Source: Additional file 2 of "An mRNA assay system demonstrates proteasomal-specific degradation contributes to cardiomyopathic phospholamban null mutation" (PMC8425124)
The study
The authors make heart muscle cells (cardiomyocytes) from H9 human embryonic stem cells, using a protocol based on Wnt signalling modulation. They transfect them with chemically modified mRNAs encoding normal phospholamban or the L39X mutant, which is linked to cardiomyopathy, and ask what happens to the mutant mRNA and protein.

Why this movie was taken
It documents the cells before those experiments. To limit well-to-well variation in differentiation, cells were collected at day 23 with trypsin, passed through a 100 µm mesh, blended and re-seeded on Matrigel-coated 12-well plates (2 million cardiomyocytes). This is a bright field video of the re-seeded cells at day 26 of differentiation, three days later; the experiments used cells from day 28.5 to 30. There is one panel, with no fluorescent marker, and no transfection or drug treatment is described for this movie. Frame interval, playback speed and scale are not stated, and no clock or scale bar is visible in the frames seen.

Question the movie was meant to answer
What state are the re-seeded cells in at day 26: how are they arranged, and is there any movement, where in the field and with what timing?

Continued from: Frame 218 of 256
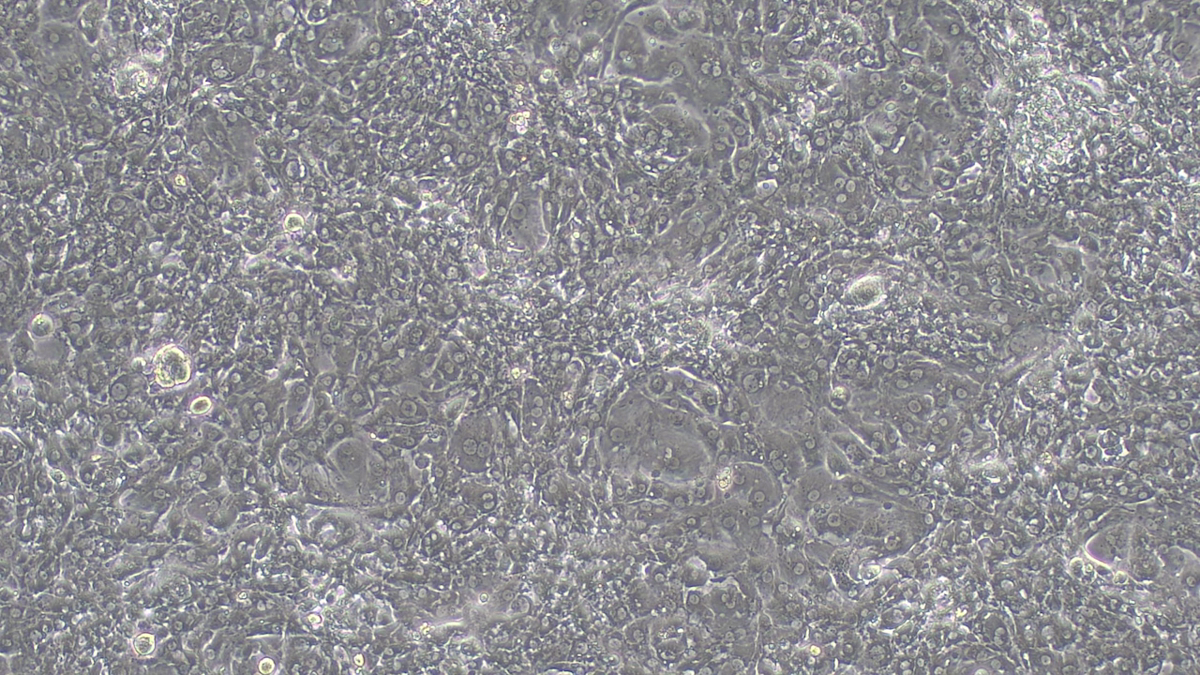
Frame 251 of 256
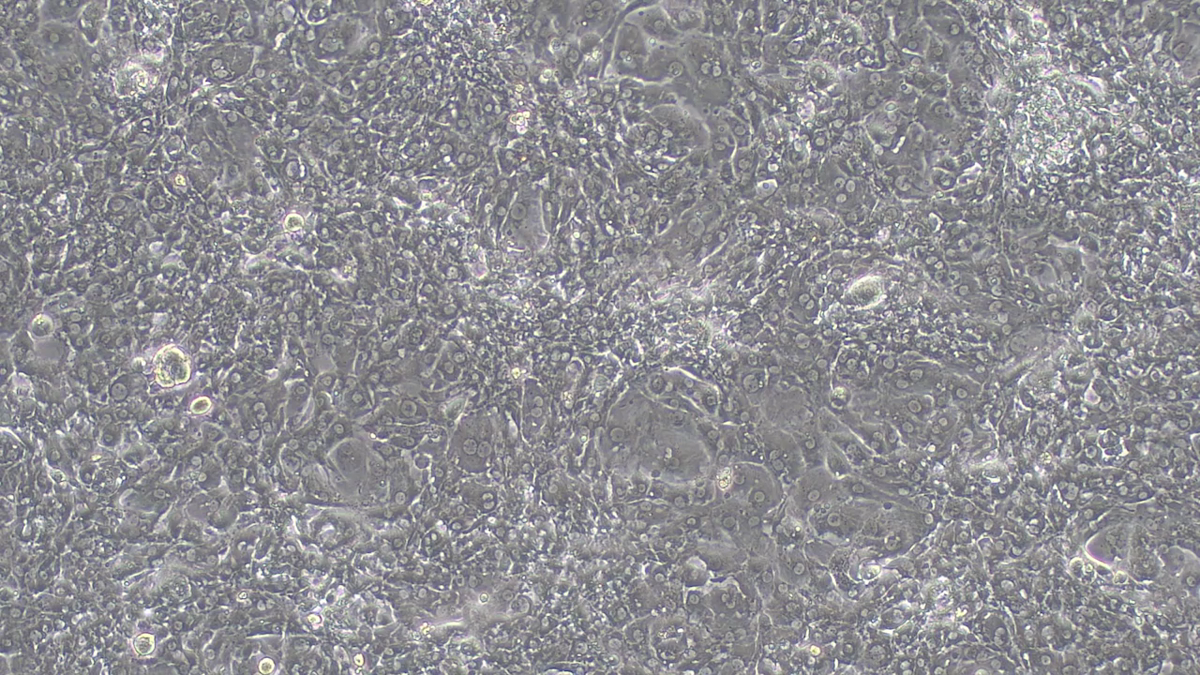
The cardiomyocytes settle further toward rest and begin no new contraction. Displacement eases from about a fifth at frame 218 to about an eighth by frame 228, along the same slow tail as after the earlier beats. The cells to the right of the refractile clump have their resting outline, as they had before the third beat.

From about frame 228 the stored picture repeats almost unchanged, so the remaining slow recoil can't be followed, and stillness there says little about the cells. A small, sudden contraction might also go unrecorded, but a beat like the other three should show.

This is the expected pause. With onsets about 91 frames apart, the next contraction would begin near frame 283, after the movie ends. The layer is therefore probably in diastole, with calcium low and pacemaker currents bringing the membrane back toward threshold.

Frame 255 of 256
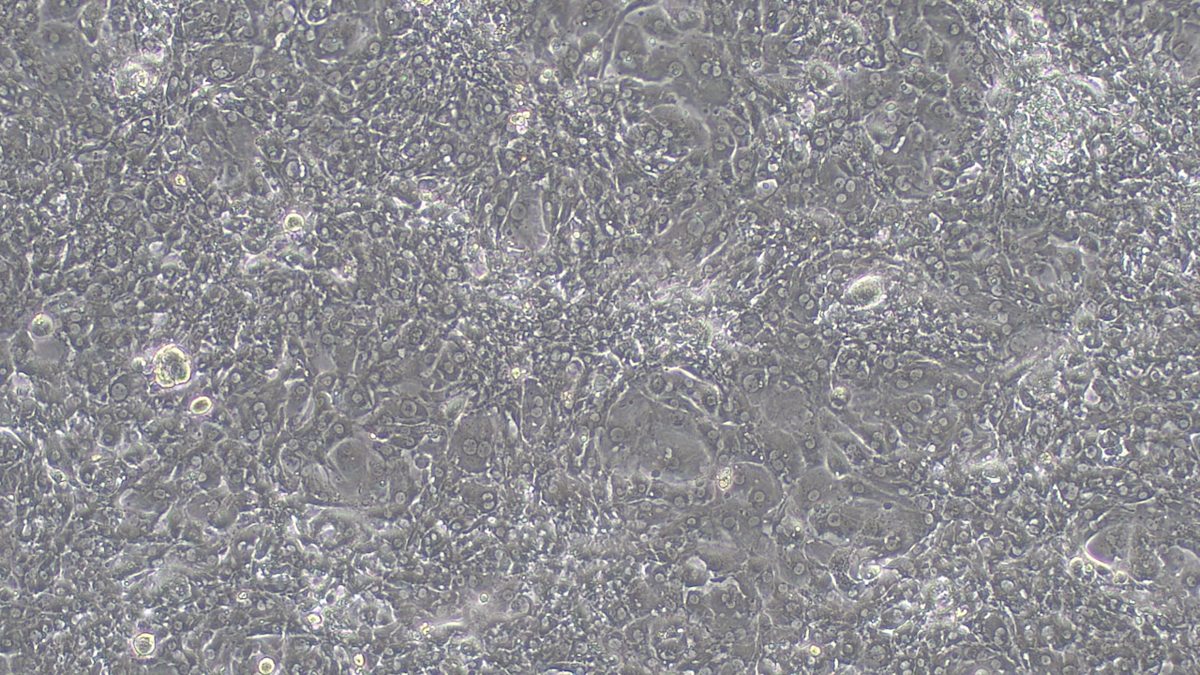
The cardiomyocytes remain at rest, with no new contraction. The packed cells in and above the central patch, the broad cell to the right of the refractile clump and the flat-cell nuclei hold their positions from frame 251 to 255. The slight gain in crispness involves no displacement, whereas each of the three beats pulled cells visibly within two or three frames of onset. It is a refresh of the stored image.

The cells are about 63 frames past the start of their third contraction, where the first two cycles were also in diastole, so quiet is expected. The pause gives no evidence of irregular pacemaking.

Over the whole movie, this attached, nearly confluent, mixed layer beats three times, as one sheet, with onsets about 91 frames apart. Force, calcium and the pacemaker site are not reported, and the true rate depends on a frame interval that is not stated.

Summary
These H9-derived cardiomyocytes have re-attached as a nearly confluent layer, in which packed, partly piled-up cells surround islands of broad, flat cells of uncertain identity. The layer contracts three times, starting at frames 10, 102 and 192, and rests between. Each beat rises in about five frames, holds near its peak for eight or nine, recoils quickly over about six, then creeps back for tens of frames. The three peaks repeat almost exactly in pattern and size. Neighbouring groups move in different directions and return, so drift or refocusing cannot explain the movement. In such cells depolarisation releases calcium and myofilaments shorten, until SERCA, restrained by phospholamban, and sodium–calcium exchange allow relaxation; calcium is not shown here. There is no visible migration or detachment. The stored picture barely changes after about frame 228, so the last quiet stretch is weak evidence.

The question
The movie answers it well. At day 26 the cells form an attached, uneven sheet that beats spontaneously as one unit. Most of the field takes part. The strongest pull, beside the dense clump on the right, moves cells about a third of a nuclear diameter. The central patch, the packed cells near the lower left edge and the upper right flat islands move clearly, while the flat cells below the central patch and the left refractile clump move least. Onsets are about 91 frames apart in both intervals, and each contraction lasts about 17 frames between half-shortening and half-relaxation. At an assumed 25–30 frames per second, that is a beat every 3–3.6 seconds, 16–20 a minute, lasting 0.6–0.7 seconds. Left and right sides shorten together. True rate, force and pacemaker site remain unknown.

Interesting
1. Cells around the upper flat islands and dense clump lead the opposite side of the sheet by about a frame or less in every beat, on shortening and, less uniformly, on relaxation. This may show the direction of activation, or cells with a shorter delay from excitation to force; in another stem-cell-derived sheet, contraction began at several sites although excitation travelled one way (PMC7511828). The order is repeatable, the cause uncertain, and image readout could affect so small a lag. High-speed voltage and calcium imaging would test it.

2. Relaxation has a fast phase and a long tail, with about a quarter of the displacement still present when recoil slows. Slow calcium removal could contribute, and so could viscoelastic recovery of cells and Matrigel. The two phases are clear, the cause is not. Calcium imaging alongside movement, with and without phospholamban knockdown, would separate these and give a baseline for the L39X experiments.

3. Cells were blended before seeding, yet packed areas and flat islands are separate, and the smoother areas move on average about 30% less than the most textured ones. Some flat islands are nevertheless dragged strongly. Flat cells may be passive non-myocytes or weakly contracting cardiomyocytes, and small clumps may have passed the mesh or like cells sorted. Troponin T, fibroblast and connexin-43 staining, with traction-force measurements, would distinguish these.

